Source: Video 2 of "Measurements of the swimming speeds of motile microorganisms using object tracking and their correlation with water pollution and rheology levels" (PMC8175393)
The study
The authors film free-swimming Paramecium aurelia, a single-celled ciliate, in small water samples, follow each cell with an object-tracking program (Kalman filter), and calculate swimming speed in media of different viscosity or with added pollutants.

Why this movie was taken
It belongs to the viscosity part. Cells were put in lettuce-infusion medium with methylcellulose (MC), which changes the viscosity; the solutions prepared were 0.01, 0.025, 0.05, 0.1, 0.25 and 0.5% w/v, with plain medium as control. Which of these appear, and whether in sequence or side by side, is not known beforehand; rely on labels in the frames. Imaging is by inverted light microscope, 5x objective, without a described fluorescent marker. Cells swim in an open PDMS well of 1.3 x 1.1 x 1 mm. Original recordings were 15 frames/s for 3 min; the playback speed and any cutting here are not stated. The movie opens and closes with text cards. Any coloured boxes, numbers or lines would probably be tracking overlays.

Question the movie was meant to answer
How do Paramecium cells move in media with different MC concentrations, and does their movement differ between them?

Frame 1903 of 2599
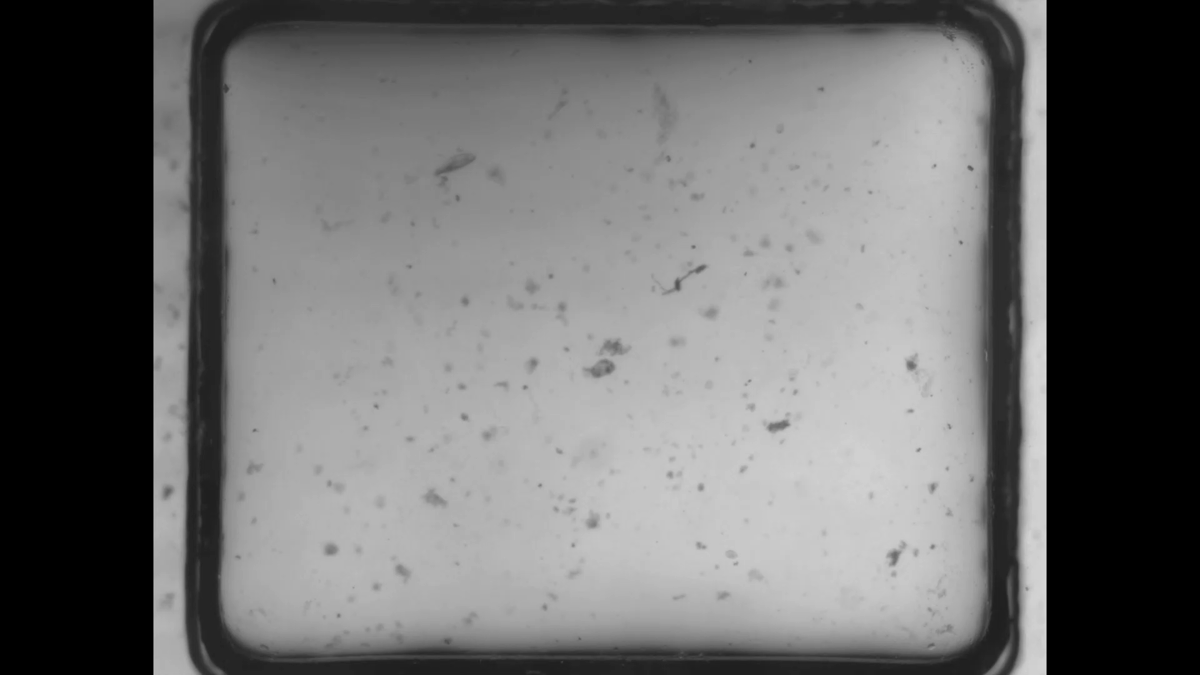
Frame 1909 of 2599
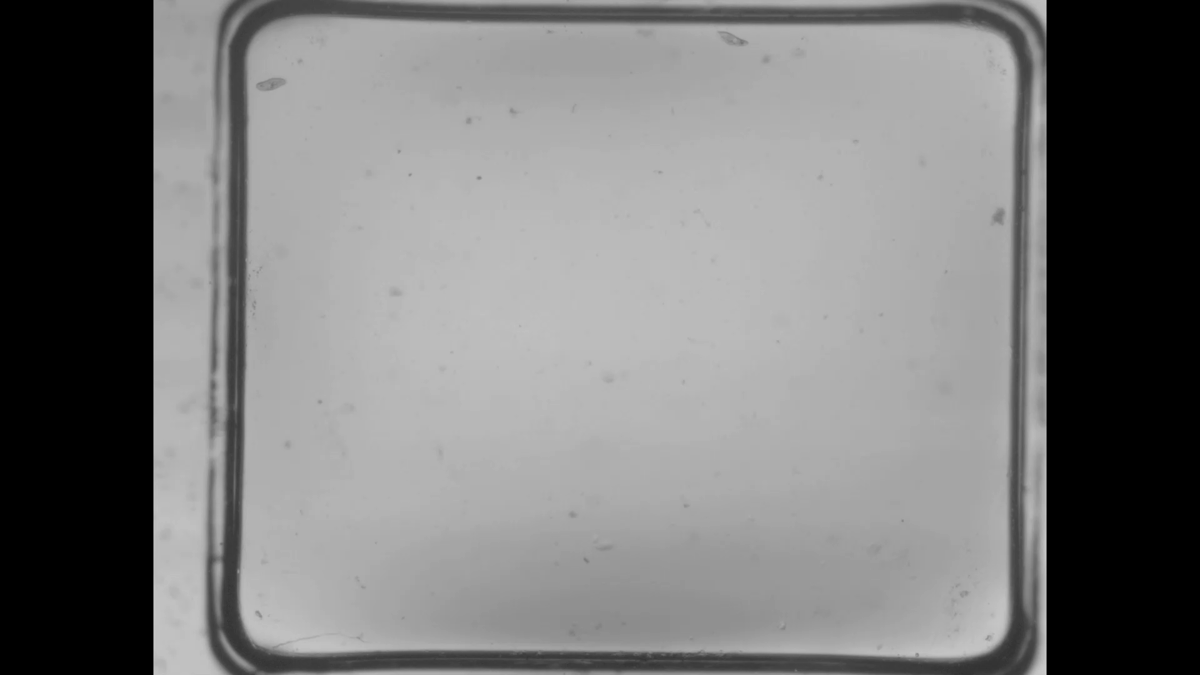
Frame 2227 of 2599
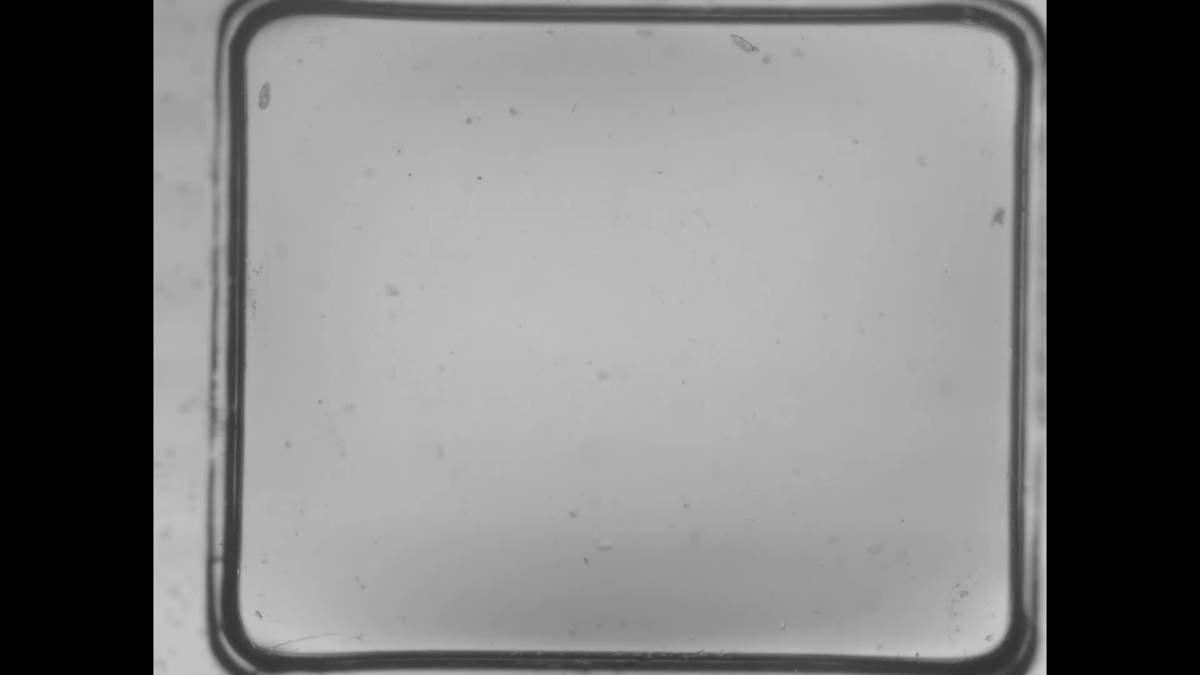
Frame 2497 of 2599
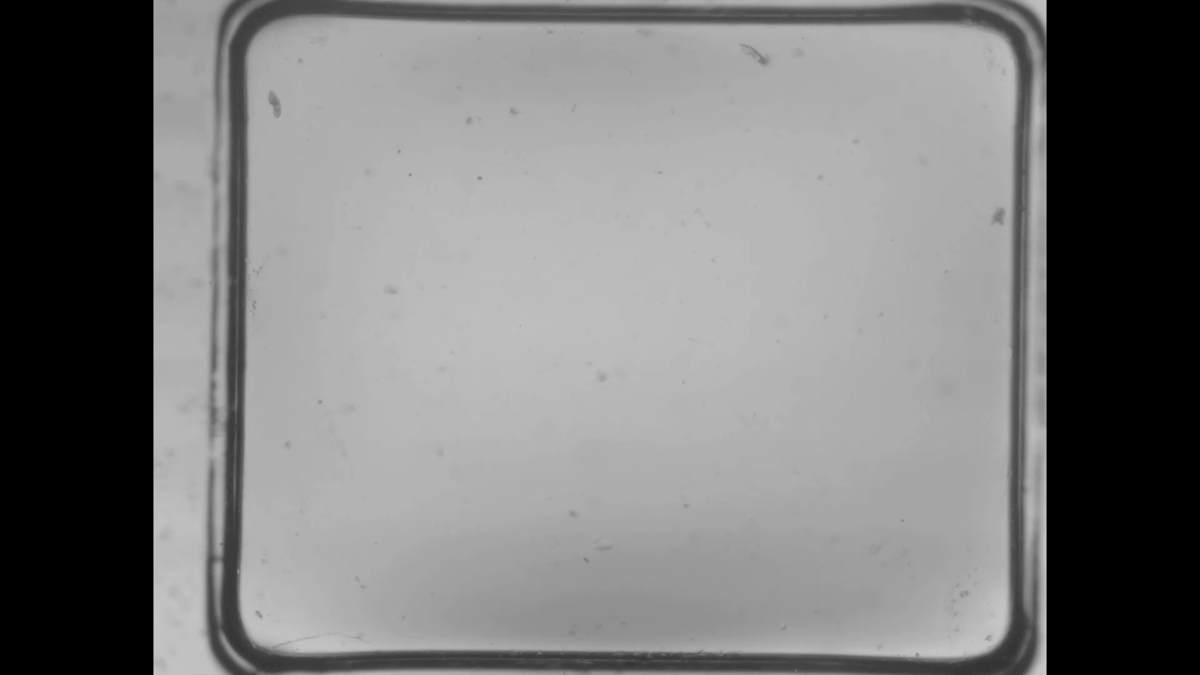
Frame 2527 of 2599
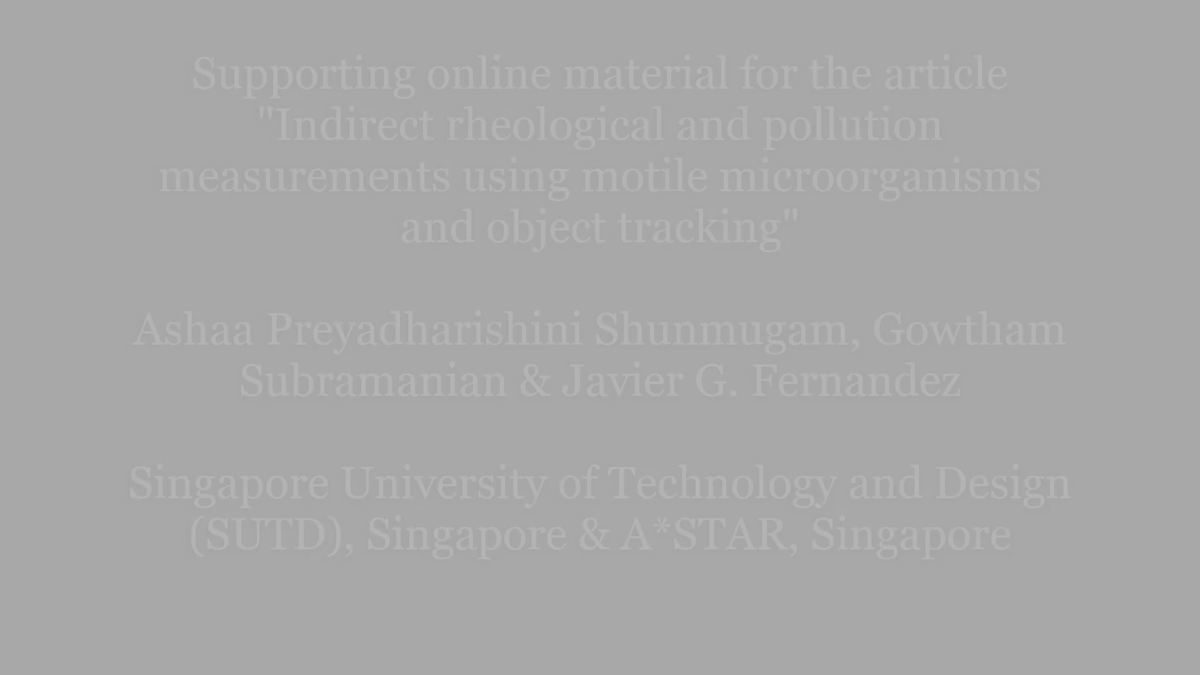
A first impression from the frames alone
The corner cell turns much more tightly per distance travelled than a simple viscous slowdown predicts. The corner cell's axis swings about 70° while its centre moves about 25 µm, then about 25° more over about 20 µm. That is an effective turning radius of roughly 20-45 µm, against about 100 µm for the loops in 0.05%. Without inertia, and with the same ciliary stroke pattern, Newtonian thickening should slow travel and turning together and leave path shape unchanged. Turning here persists while travel collapses. Possible causes: the stroke pattern changes under load, some ciliary fields stall before others, polymer elasticity acts differently on rotation and translation, wall drag pivots the cell, or this individual simply turns more. The upper cell creeps mainly along its own axis, so the effect is not general.

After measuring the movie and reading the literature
Tight pivoting of Paramecium not specific to thickener
In the thickest medium one Paramecium really pivots tightly while hardly advancing, but two cells in the thinnest mixture and one zinc-exposed cell without thickener also pivot this tightly, so the pivot is probably ordinary turning on the spot slowed down, although the cause was not tested.

The missing tests come first. These movies hold one or two cells per condition, no plain-medium clip, no Newtonian thickener and no resolved cilia, so nothing here can test why the cell pivots.

The pivot itself is real, in 1 of 2 cells at 0.5% MC. The corner cell's axis turns 94 degrees while its centre travels 31 pixels, just under a body length, a radius of 0.57 body lengths. Walls are still, image length is nearly constant, and 9-19 pixels separate it from the wall. The 0.05% cell loops at 1.4-1.9 body lengths; the second 0.5% cell creeps nearly straight.

The inference that thick medium changes path shape compares two individuals that may be doing different things. I therefore measured axis rotation per half body length of travel, keeping only windows where the cell lay nearly in plane. The corner cell has a median of 50 degrees. Two of five other MC cells reach that: at 0.01%, cell B in a third of its windows, and cell A in all three usable windows while delayed at the left wall, against medians of 10 before and 8 after. Among nine usable tracks in Videos 3-5, one cell pivots persistently: zinc 5X, without MC, in 81 of 81 windows (75% length cut), at 0.27 body lengths. High viscosity is therefore not necessary for such turning.

Several measurements go against a simple story. The 0.1% cell reorients on the spot, but partly by tipping end-on; none of its 23 in-plane windows reaches 50 degrees. Neither do any at 0.05% (107) or in the upper 0.5% cell (68). Both 0.01% cells are at side walls, cell A is coarsely sampled, and the zinc cell is poisoned. A Video 5 track I first counted was debris. Axis rate times viscosity is similar across whirling cells at one lag but not at another, and the near-straight upper cell gives similar values, so it is weak support.

My best reading, about 70%, is a whirling or avoiding-type turning state, slowed by the 40 cP medium. A published Paramecium model gives turning with zero forward velocity, and gyration about a mean position after wall collision is described. The ciliary state here is inferred. A wall effect (15%) or a viscosity-altered stroke (10%) remain possible.

The source paper analyses centre tracks and speed only, in text, Fig. 1 and SFigs 1, 3 and 4, and does not report the pivot. What is left as new is one cell pivoting for a whole clip, which is too little to carry a claim.

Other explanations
1. Wall effect, hydrodynamic or as contact trigger: about 15% as sole cause. For: corner gap 0.3-0.6 L; both tight 0.01% cells are at side walls. Against: no visible contact for the corner cell; zinc cell is about 100 px from the side walls (its distance to the floor is unknown).
2. Viscosity-dependent ciliary stroke, or some ciliary fields stalling first: about 10%. For: Machemer 1972 on increased viscosity exists (reference title only); 0.05% and 0.1% cells do not reach such in-plane curvature. Against: tight turning at 2.1 cP and without MC; the other 0.5% cell goes nearly straight. Not excluded.
3. Polymer elasticity acting differently on rotation and translation: about 3%. Same evidence; no Newtonian thickener tested.
4. Slice of a slow ordinary helix: may overlap with the best explanation. Some roll is suggested in a check, but cruising tracks are much straighter.
5. Measurement artefact or depth motion: under 2%.

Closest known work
Nearest: PMC9946239 (opened), Paramecium electrophysiology/kinematics model. Same: in the turning phase forward velocity in its spherical model falls to 0 while the rotation axis tilts (about 34 deg; up to 90 deg assumed for strong reactions), giving turning without translation. Differs: no MC, sub-second reactions. 
PMC4541324 (opened): after wall collision Paramecium 'gyrates its body about a mean position'; frequent turns in thin films. Differs: P. multimicronucleatum, thin films and channels, no MC in the passages read.
PMC6187482 (opened): P. caudatum tracked in viscous media; the passages returned give speeds, no turning per distance.
Not opened: PMC10206458 (obstacle-triggered avoiding reactions), PMC4361863 (Chlamydomonas gait in viscoelastic fluids).
What is left as new: only that one cell kept pivoting for the whole clip at 40 cP.

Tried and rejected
Drift, debris flow, depth travel, wall contact: do not explain the pivot. Steady rise of curvature with MC: not seen; 0.01% has tight windows, 0.05% and 0.1% none in plane. A general 0.5% effect: upper cell nearly straight. Withdrawn from my first version: the Video 5 'tight' track, which is debris; the real cell viewed there (trichloroethylene 5X) turns with R 1.23 L. Also withdrawn: the 0.1% cell as evidence of equally tight in-plane turning. Viscosity scaling of rates: lag-dependent, kept only as weak.

